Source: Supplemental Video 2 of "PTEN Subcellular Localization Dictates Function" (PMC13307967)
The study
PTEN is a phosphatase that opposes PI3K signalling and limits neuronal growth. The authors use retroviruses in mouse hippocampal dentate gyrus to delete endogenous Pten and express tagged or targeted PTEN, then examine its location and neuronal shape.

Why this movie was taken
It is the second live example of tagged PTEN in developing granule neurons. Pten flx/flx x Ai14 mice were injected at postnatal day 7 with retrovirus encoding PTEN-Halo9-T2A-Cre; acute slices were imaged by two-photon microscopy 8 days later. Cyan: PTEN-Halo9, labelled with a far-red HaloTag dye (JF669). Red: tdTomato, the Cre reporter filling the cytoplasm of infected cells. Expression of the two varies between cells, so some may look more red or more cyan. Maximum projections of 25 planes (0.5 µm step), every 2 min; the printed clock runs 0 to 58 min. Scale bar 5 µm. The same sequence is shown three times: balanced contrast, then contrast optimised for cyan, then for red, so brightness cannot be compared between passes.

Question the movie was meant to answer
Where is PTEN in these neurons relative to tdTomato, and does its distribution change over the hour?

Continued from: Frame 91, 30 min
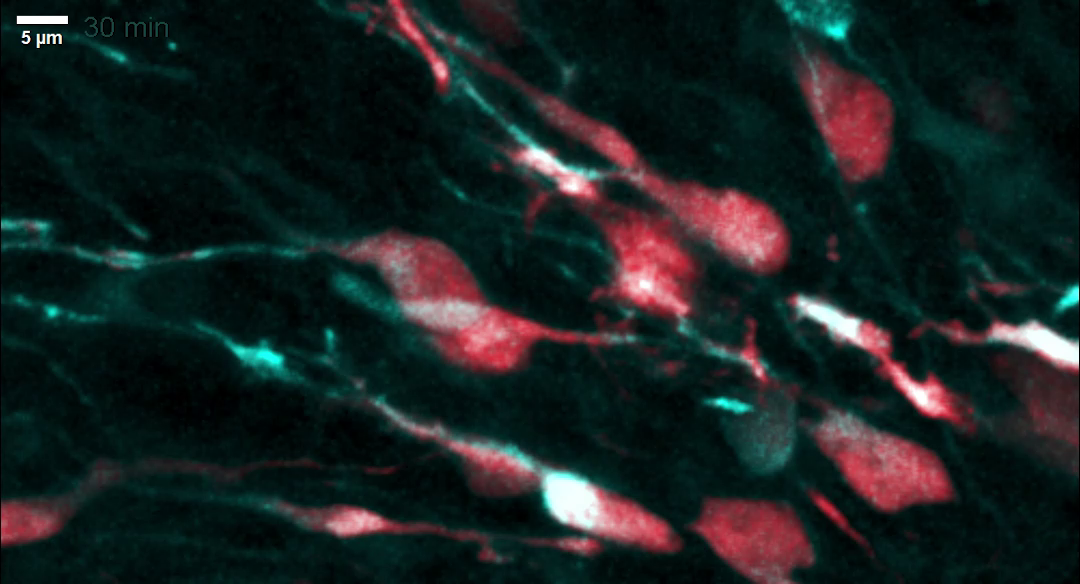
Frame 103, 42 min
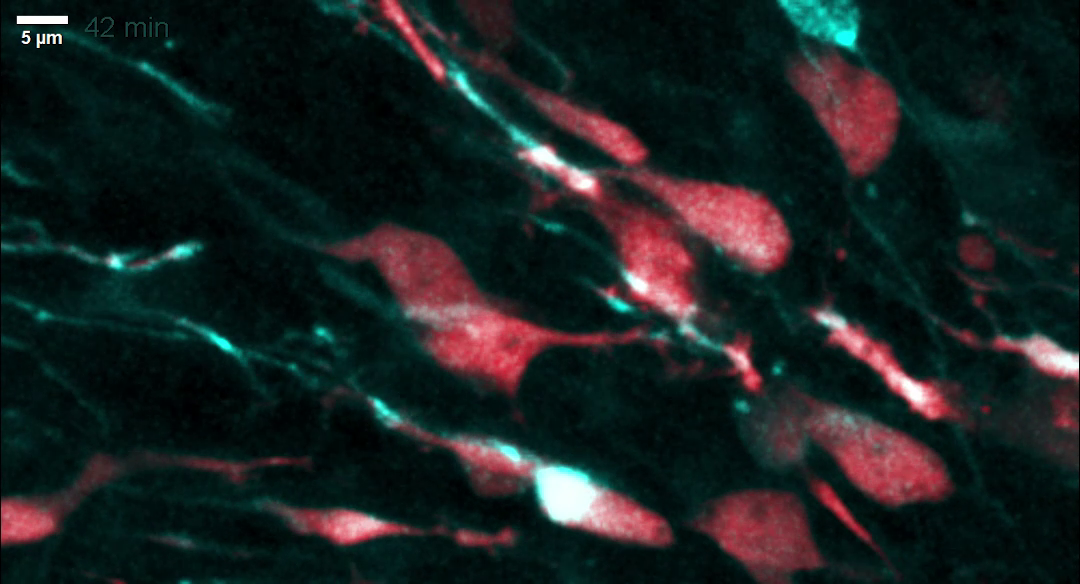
The most telling change is a probable retraction in the long process that had seemed to join the central pair. It looks continuous until 34 min, breaks up by 36 min and ends by 38 min in a bright, bent tip roughly 12 µm short of the soma. PTEN and tdTomato both gather in that tip, as expected if cytoplasm is drawn back into it. Two overlapping neurites could have appeared continuous, and drift still contributes, since the round soma also fades.

A PTEN-rich neurite beside the pair's higher process does the reverse: its tip advances about 5 µm from 36 to 42 min, led by a bright PTEN segment, so the same hour holds PTEN in an advancing and a withdrawing end.

A tdTomato-filled neurite at lower left also shortens by about 8 µm with little visible PTEN, so visible PTEN enrichment does not accompany every withdrawal.

The stout process draws back about 2–3 µm by 34 min, then stalls. Its PTEN-rich upper segment beads and shrinks to a small cap, while tdTomato still fills the shaft. PTEN redistribution or departure of an overlapping neurite could explain this. The PTEN-rich wedge splays by 32 min, then becomes slender, consistent with growth-cone remodelling.

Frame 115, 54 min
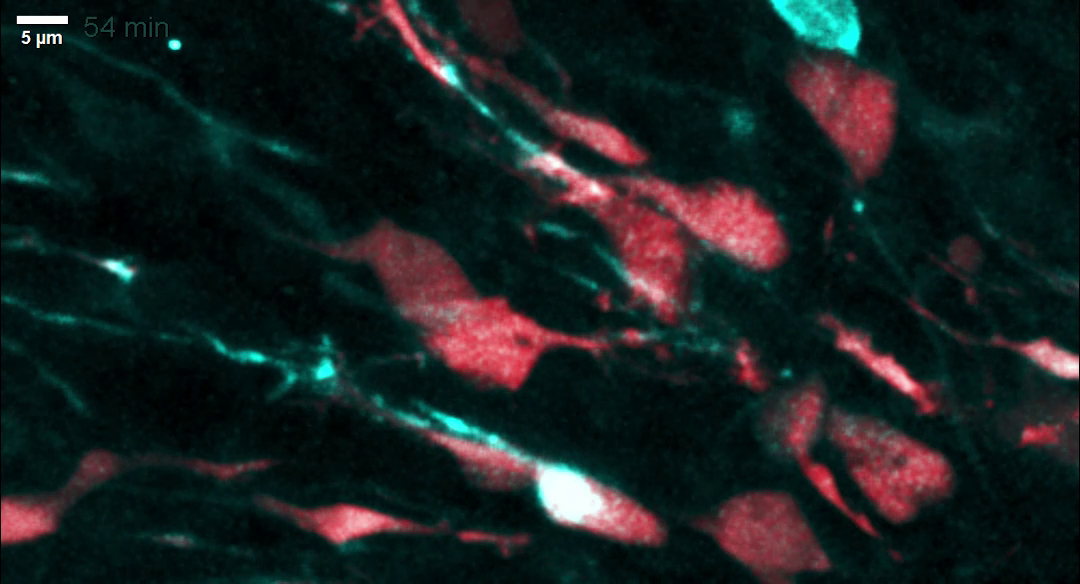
The bent neurite left of the central pair keeps withdrawing, about 6 µm more in small steps, nearly all of it by 50 min, after which it stalls. That steady course supports a real retraction. PTEN stays in the tip as it shortens into a compact end, as expected if cytoplasm is gathered back.

The neurite beside the pair's higher process advances instead, by roughly 10 µm: it steps forward to 44 min, pauses, then extends a thin thread by 54 min. A bright PTEN segment occupies its end until 50 min, and at 54 min the thread carries PTEN as a bead near its tip. The PTEN-rich neurite toward the lower bright soma splays spikes by 52 min and forms a bright, star-like end by 54 min. Faint PTEN strands already reach this place at 42 min, so PTEN may be accumulating where an existing neurite swells into a growth cone rather than marking a long advance.

The stout process thins and shortens slightly, losing its PTEN cap between 46 and 48 min while tdTomato still fills the shaft. PTEN leaving the end, or an overlapping neurite moving away, would fit. The dim round soma gains a tdTomato-filled band in line with the process below, probably another cell drifting into depth.

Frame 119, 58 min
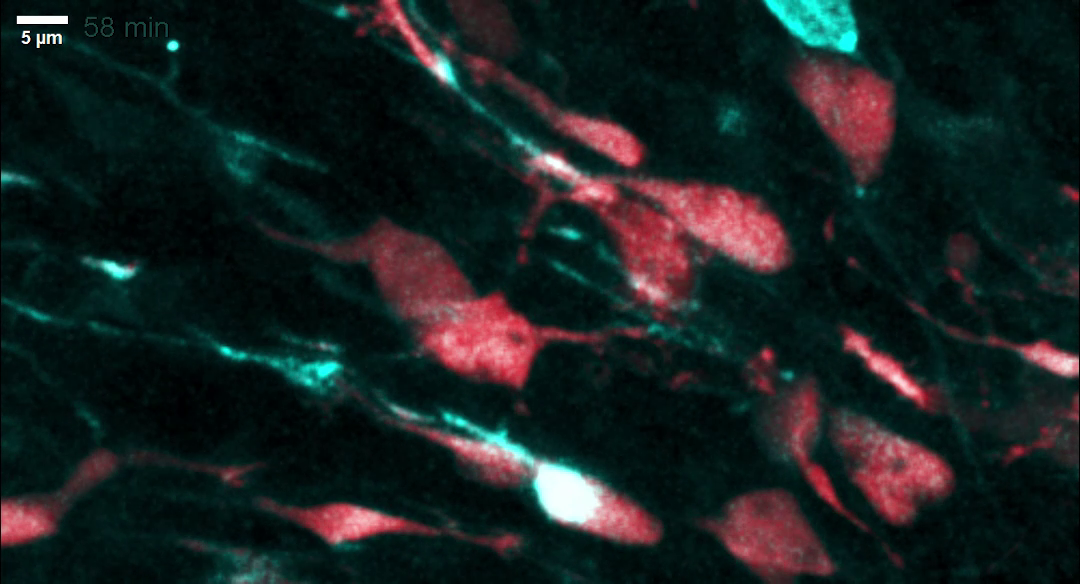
A neurite beside the central pair's higher process now opens a growth-cone-like end. Its tip was a thin, PTEN-containing thread at 54 min; by 56 min PTEN fills a broad fan there, and by 58 min the fan has folded into a loop beside the thread. Broadening and folding within 2 minutes fits actin-driven spreading at the end of an advancing neurite, and the fan is richer in visible PTEN than in tdTomato. Another neurite passing underneath could add to it in projection.

In the central group, a thin, arched tdTomato-filled process bordering the dark, probably unlabelled cell brightens and becomes beaded. It carries almost no visible PTEN, but part of it lies there from the start of the hour and had already reached about as far down, so this is better read as a standing process thickening or coming into focus than as a new branch.

The PTEN-rich growth cone toward the lower soma folds its star-like spikes into a wedge while keeping its PTEN. The withdrawing neurite has stalled, with PTEN still in its short end, whereas the stout process shortens by about 3 µm without regaining its PTEN cap. PTEN therefore marks some motile ends but does not consistently accompany extension or retraction.

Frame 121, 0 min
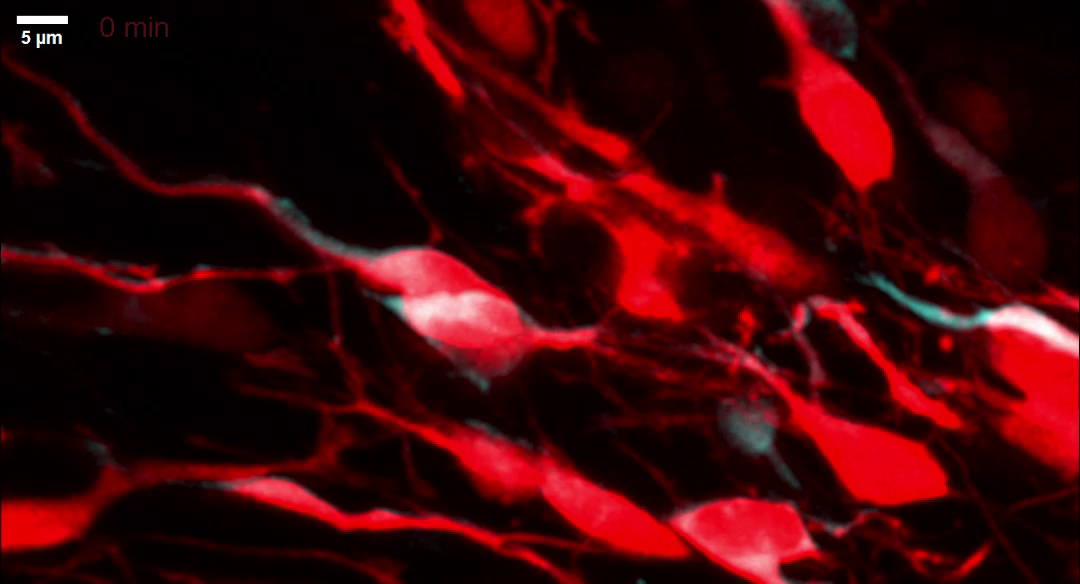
The same hour begins a third time, now with contrast set for tdTomato, so nothing here is a response. tdTomato reveals a much denser mesh of fine neurites, many with no visible PTEN, so some neurites I called poor in tdTomato may have been only too dim to show it. The long process from the central pair now carries tdTomato continuously away from the soma, while PTEN is most visible in a segment near the soma. Two overlapping neurites could still produce that.

PTEN nevertheless dominates the thin neurite entering the large soma at right and the small round soma with its short process, so the ratio probably does vary between cells. The strand hanging from the stout process's hooked tip carries both markers, favouring a true branch over a passing neurite. A rounded dark gap among the upper somata is probably an unlabelled cell bordered by infected neighbours. Saturated tdTomato hides any detail inside somata.

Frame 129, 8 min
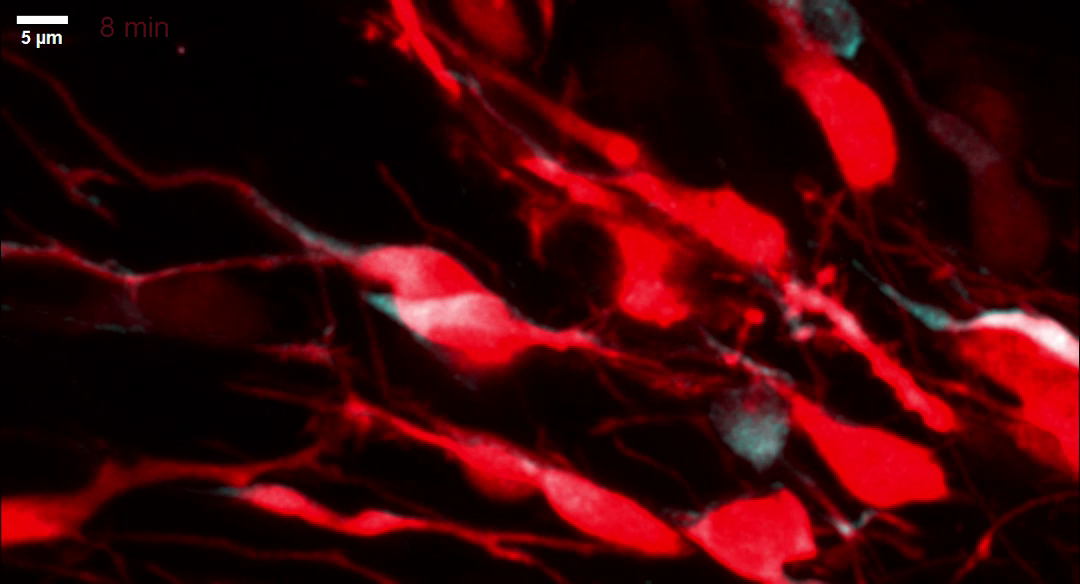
The stout process resorbs or loses its hanging strand and rebuilds its leading end, and tdTomato contrast shows that the whole shaft takes part. The hook straightens by 4 min while the shaft thickens. By 6 min frills cover the upper end and shaft, and by 8 min knobs cluster at the tip, as expected if actin is driving protrusions along the process rather than only at one growth cone. The strand's bead separates from the shaft in projection by 6 min before lying against the knobbed tip at 8 min. Shared markers were therefore weaker evidence for a true branch than I suggested; a passing neurite remains possible. PTEN stays strongest in the upper part, with tdTomato throughout.

At far left, a diffuse tdTomato patch becomes a branched neurite ending roughly 5 µm farther along, with a little PTEN near its tip. This could be a growth cone advancing, but one upper soma sharpens and the round PTEN-rich soma enlarges over the same minutes, so drift through depth probably contributes.

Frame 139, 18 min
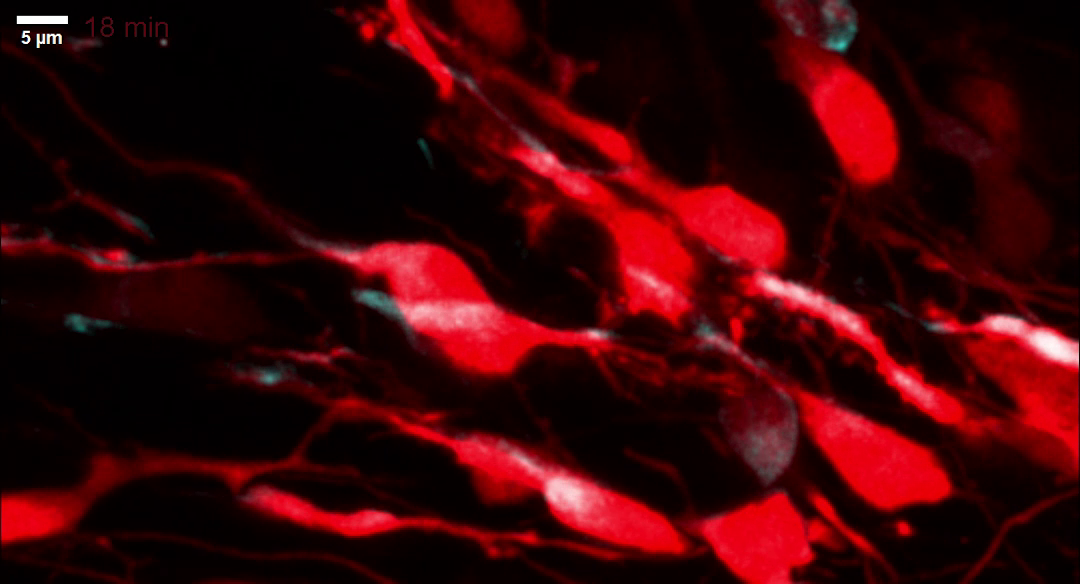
The stout process repeats its sequence of a splayed star, compact mass, extended tip and slight withdrawal, and tdTomato contrast shows where PTEN lags. At 16 min the farthest 3 µm of the tapered tip are filled with tdTomato while PTEN lies just behind, and by 18 min the tip has drawn back 3–4 µm towards that PTEN-rich stretch. tdTomato is strong there, so thinness alone is a weaker explanation. But a thin tdTomato-filled rod lies at exactly this place from 8 to 14 min, so the PTEN-poor end may be a separate neurite that briefly merged with the tip. At 10 min a PTEN streak runs along the shaft's edge, then merges with it by 14–16 min; PTEN redistribution or a shifting neighbour would both fit.

Between the central pair's two processes, the forked neurite drops a thin branch onto the lower process (10–14 min), loses it, and sends another about 5 µm farther by 16–18 min, with PTEN in patches behind its tip. Exploratory branching of this kind fits a dendrite or axon still choosing its course.

The round soma is not free of tdTomato as I thought: a dim tdTomato-filled dome occupies its upper part, with PTEN strongest at the lower pole and as a thin rim. This fits a nucleus admitting tdTomato but holding less PTEN, although overlying neurites could contribute.

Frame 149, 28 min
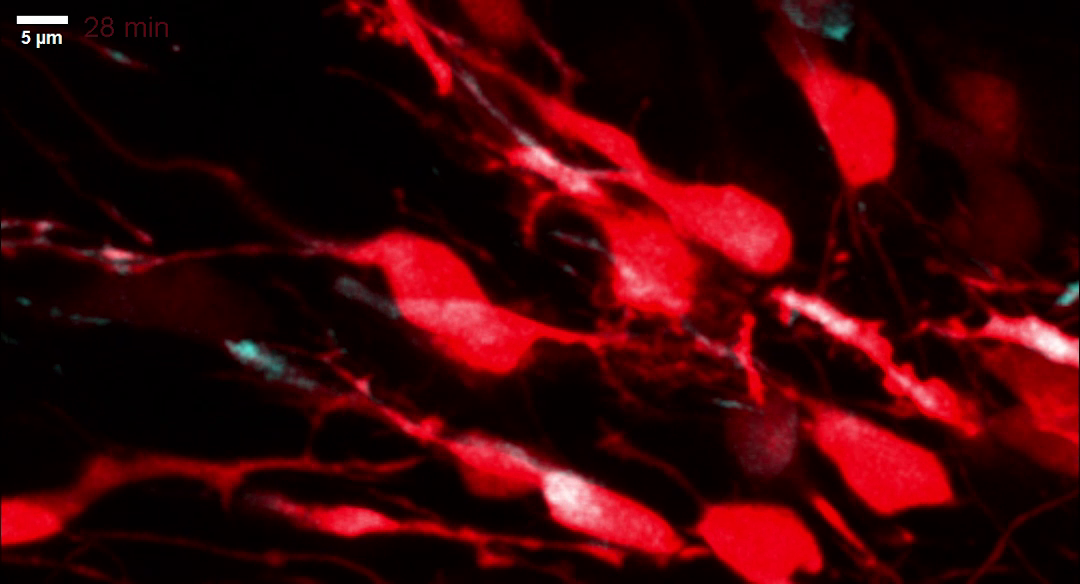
The stout process now withdraws while its whole shaft stays active. Its upper end retreats gradually to a blunt tip, and by 26–28 min knobs and spikes line the shaft down to the lower end, as expected if actin drives side protrusions during shortening. PTEN occupies two places throughout: a strong pool in the withdrawing upper segment and a weaker one in the lower swelling, with a PTEN-poor waist between them. The process is therefore not simply PTEN-rich above and PTEN-free below.

The swelling left of the lower neurons splays at 22 min, elongates, then gathers into a wedge. It shows little tdTomato even at this contrast, which supports a genuine difference in PTEN:tdTomato ratio, though one that may reflect expression. The PTEN-rich strand reaching the right-hand soma disappears by 26 min, leaving a tdTomato-filled process; it may have been a separate neurite, so I should not have assigned its ratio to that soma.

Beside the round soma, a tdTomato-filled stub becomes a branch about 8 µm long by 28 min, crossing a PTEN-rich neurite. Its growth shows little visible PTEN beyond the crossing, although drift may reveal some of its length.

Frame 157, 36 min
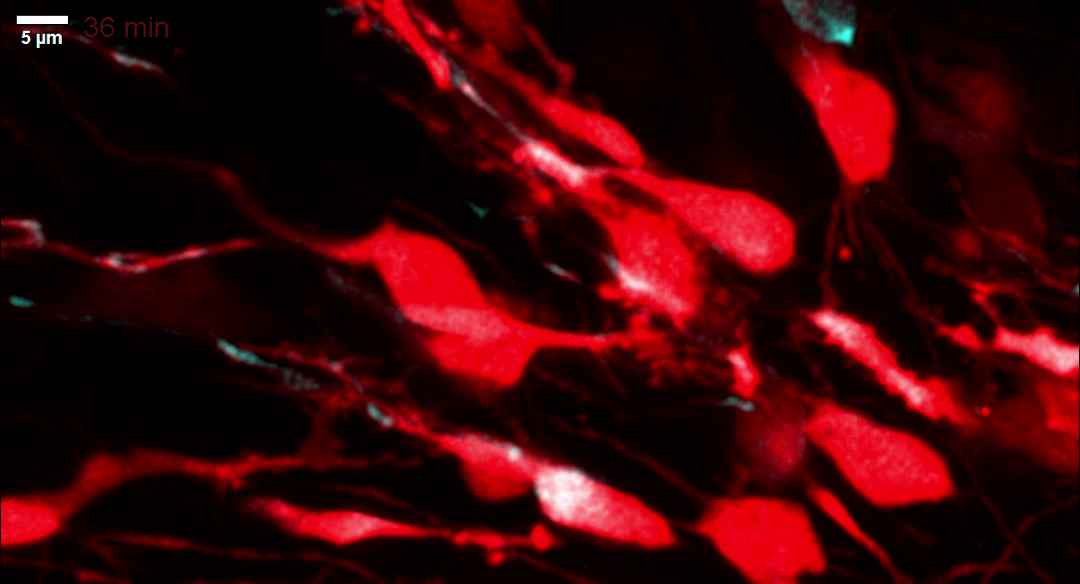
The stout process keeps withdrawing and its outline becomes smoother. Its upper end draws back 4–5 µm, broad side lobes shrink to fine ruffles, and the shaft straightens, as if actin-driven side protrusions are being resorbed. PTEN is strongest near the upper tip at 32 min, then runs along the shaft's core into the lower part by 36 min, while the edges remain mostly tdTomato. PTEN may spread with the cytoplasm, but the lower part already held PTEN, and the core is also the thickest part, so neither spread nor selective enrichment is shown.

The forked neurite that had grown toward the lower long process now withdraws about 8 µm, most of it after 32 min, and dims as it goes, so retraction and tilting out of depth may both contribute. At this age newborn granule cells are known to extend and retract dendrites repeatedly over days (PMC5335612); here single neurites reverse within minutes.

A tdTomato bead separates from the lower end as that end recedes slightly; it could be a swelling on a fine neurite or a shed fragment. The branch beside the round soma shortens from about 8 to 4 µm, leaving the PTEN-rich streak below it, so their earlier crossing was probably overlap. The PTEN-rich wedge narrows again into a slender neurite, with little tdTomato even at this contrast.

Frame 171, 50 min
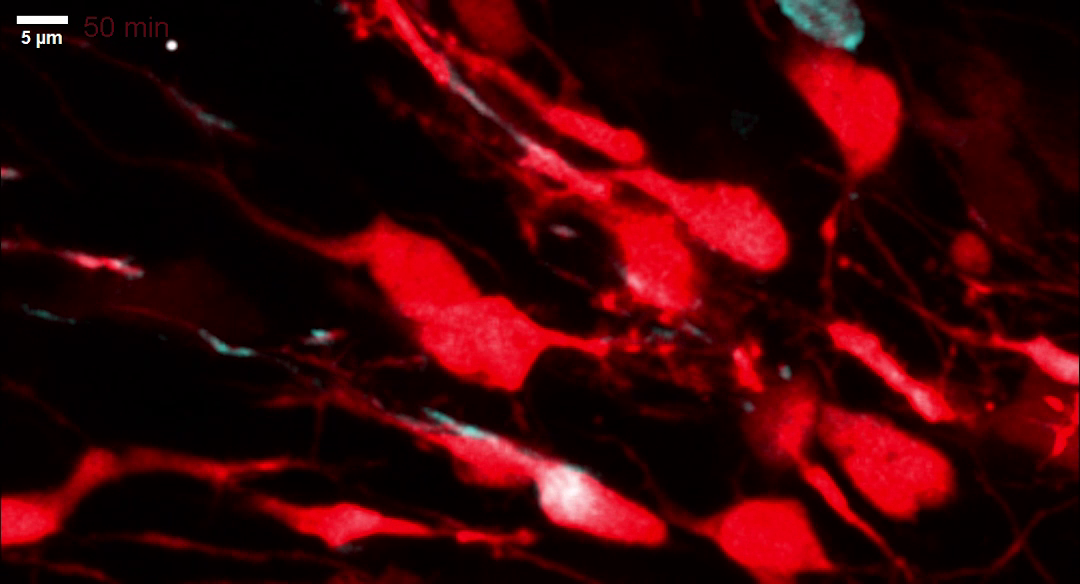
A PTEN-containing neurite withdraws from the central pair, and tdTomato contrast changes which cell it seems to belong to. Its tip pulls back sharply by 38 min, holds until about 42 min, then retreats another 6 µm, shortening into a compact end that still carries PTEN and much tdTomato. The pair's own tdTomato-filled process stays intact along a separate, higher path. The apparent junction was therefore probably a crossing or contact, not a soma's main process breaking, although a lost side branch remains possible. Beside that higher process another neurite advances about 9 µm, mostly by 44 min, with PTEN strong and tdTomato modest in its leading segment.

The stout process keeps ruffling. Its lower end spreads until 44 min and narrows by 48 min as PTEN fades along the shaft. Near-saturated tdTomato hides any parallel decline at this contrast, but in the less saturated passes tdTomato in the upper third stays level while PTEN falls to about two-fifths, so thinning is not the main cause. PTEN leaving, or a PTEN-rich neighbour departing, remains possible.

On a fine process just above, a tdTomato-filled swelling lies near the stout tip at 48 min and about 5 µm farther away at 50 min, perhaps a travelling bulge of cytoplasm or two separate varicosities. It shows no clear PTEN enrichment.

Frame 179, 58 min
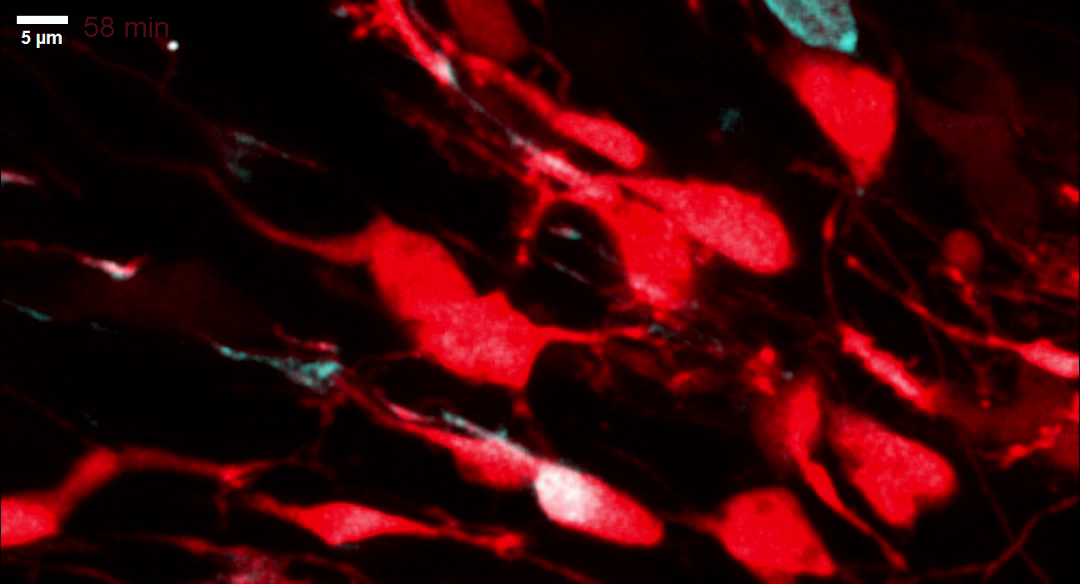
The stout process contracts while its surface roughens again: smooth at 50 min, it grows side knobs and a ragged lower end by 52 min, briefly shows a thin upper extension at 54 min, then shortens by about 3 µm, drawing in at both ends. Actin remodelling continues here with almost no visible PTEN, as it does in a tdTomato-filled structure at far right that turns from a compact patch into a branched ribbon.

The neurite beside the central pair's higher process, which has been advancing for some 15 minutes, extends a thin tdTomato-filled thread about 6 µm by 54 min with PTEN in beads along it, then its end broadens into a fan by 56 min, as a growth cone might. The PTEN-rich growth cone toward the lower soma folds from star to wedge with little tdTomato of its own.

The arched process beside the probable unlabelled cell brightens and beads, but it has bordered that cell since the hour began, so it is not a new branch.

Across the hour, PTEN's pattern differs from tdTomato's and shifts locally with neurite remodelling, without consistent enrichment at moving ends. Several somata show PTEN around a tdTomato-filled, probably nuclear centre, and slow changes in whole somata follow drift through depth rather than relocation.

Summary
PTEN removes the PIP3 that PI3K makes at the plasma membrane, restraining Akt–mTOR growth signalling, so its location could set where a neuron's growth is limited. In these young granule neurons, retroviral Cre deletes Pten and switches on tdTomato while PTEN-Halo9 replaces PTEN. Over one hour, shown three times, somata largely stay in place while neurites remodel within minutes, probably through actin. A stout process straightens (0–8 min), splays and extends (10–16), withdraws (16–36) and ruffles until 58; it might belong to a glial progenitor. Its upper segment is PTEN-rich at 24–34 min, then loses most of that PTEN by 48–50 while its tdTomato holds. A forked neurite extends until about 20 min and withdraws about 10 µm by 36. A neurite left of the central pair pulls back from 36 min and stalls by 50 with PTEN in its tip, while one beside the pair's higher process advances about 15 µm (36–54), with PTEN at or near its end, and fans out at 56. A PTEN-rich growth-cone-like ending splays by 54 and folds by 58. The tissue drifts slowly through the imaged depth: some somata fade steadily while others brighten.

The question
Partly answered. PTEN does not simply match tdTomato. In the lowest soma it forms a rim and polar cones around a tdTomato-filled, probably nuclear centre (0–18 min), with similar patterns in the central pair and the round soma and in the companion movie. So PTEN is mainly outside the nucleus there; cytoplasm and membrane cannot be separated. It also fills fine neurites and some motile ends, in proportions that vary between cells and along processes. Its local distribution changes within the hour as neurites remodel, most clearly in the stout process, though a departing neighbour could contribute. No cell-wide relocation or consistent enrichment at moving ends appears. Whole-soma changes, including the lower soma's PTEN cap, follow drift and cannot be read as redistribution. Variable expression and overlap prevent a claim of selective targeting.

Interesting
1. The lower soma's PTEN cap grows mainly from 14 to about 36 min, then holds, at the pole facing its process. It may be the soma's own polar cytoplasm sliding into depth, which would match the PTEN-rich poles of other somata; accumulation or an overlapping cell is possible, and confidence is low. Inspect single optical planes in drift-corrected stacks, with membrane, nucleus and Golgi labelled in sparsely infected tissue.

2. The stout process keeps ruffling after its upper segment falls to about a third of its 30-min PTEN signal, with tdTomato almost unchanged. Continued ruffling is fairly certain, and thinning is unlikely to explain the loss; whether PTEN left or a neighbour did is not. Loss could permit local PIP3 signalling. Image PTEN with a PIP3 reporter and a volume marker, identify the cell type, and compare catalytically inactive PTEN.

3. PTEN occupies both a withdrawing tip (38–58 min) and a steadily advancing one (36–54), so its presence does not predict direction; confidence is moderate, since this rests on a few neurites. Other work places PTEN mainly in the growth cone's centre and sees brief membrane recruitment during repulsion (PMC3978343), which these projections could not resolve. Track many tips with PTEN:volume ratios, then recruit PTEN acutely to individual tips with light.

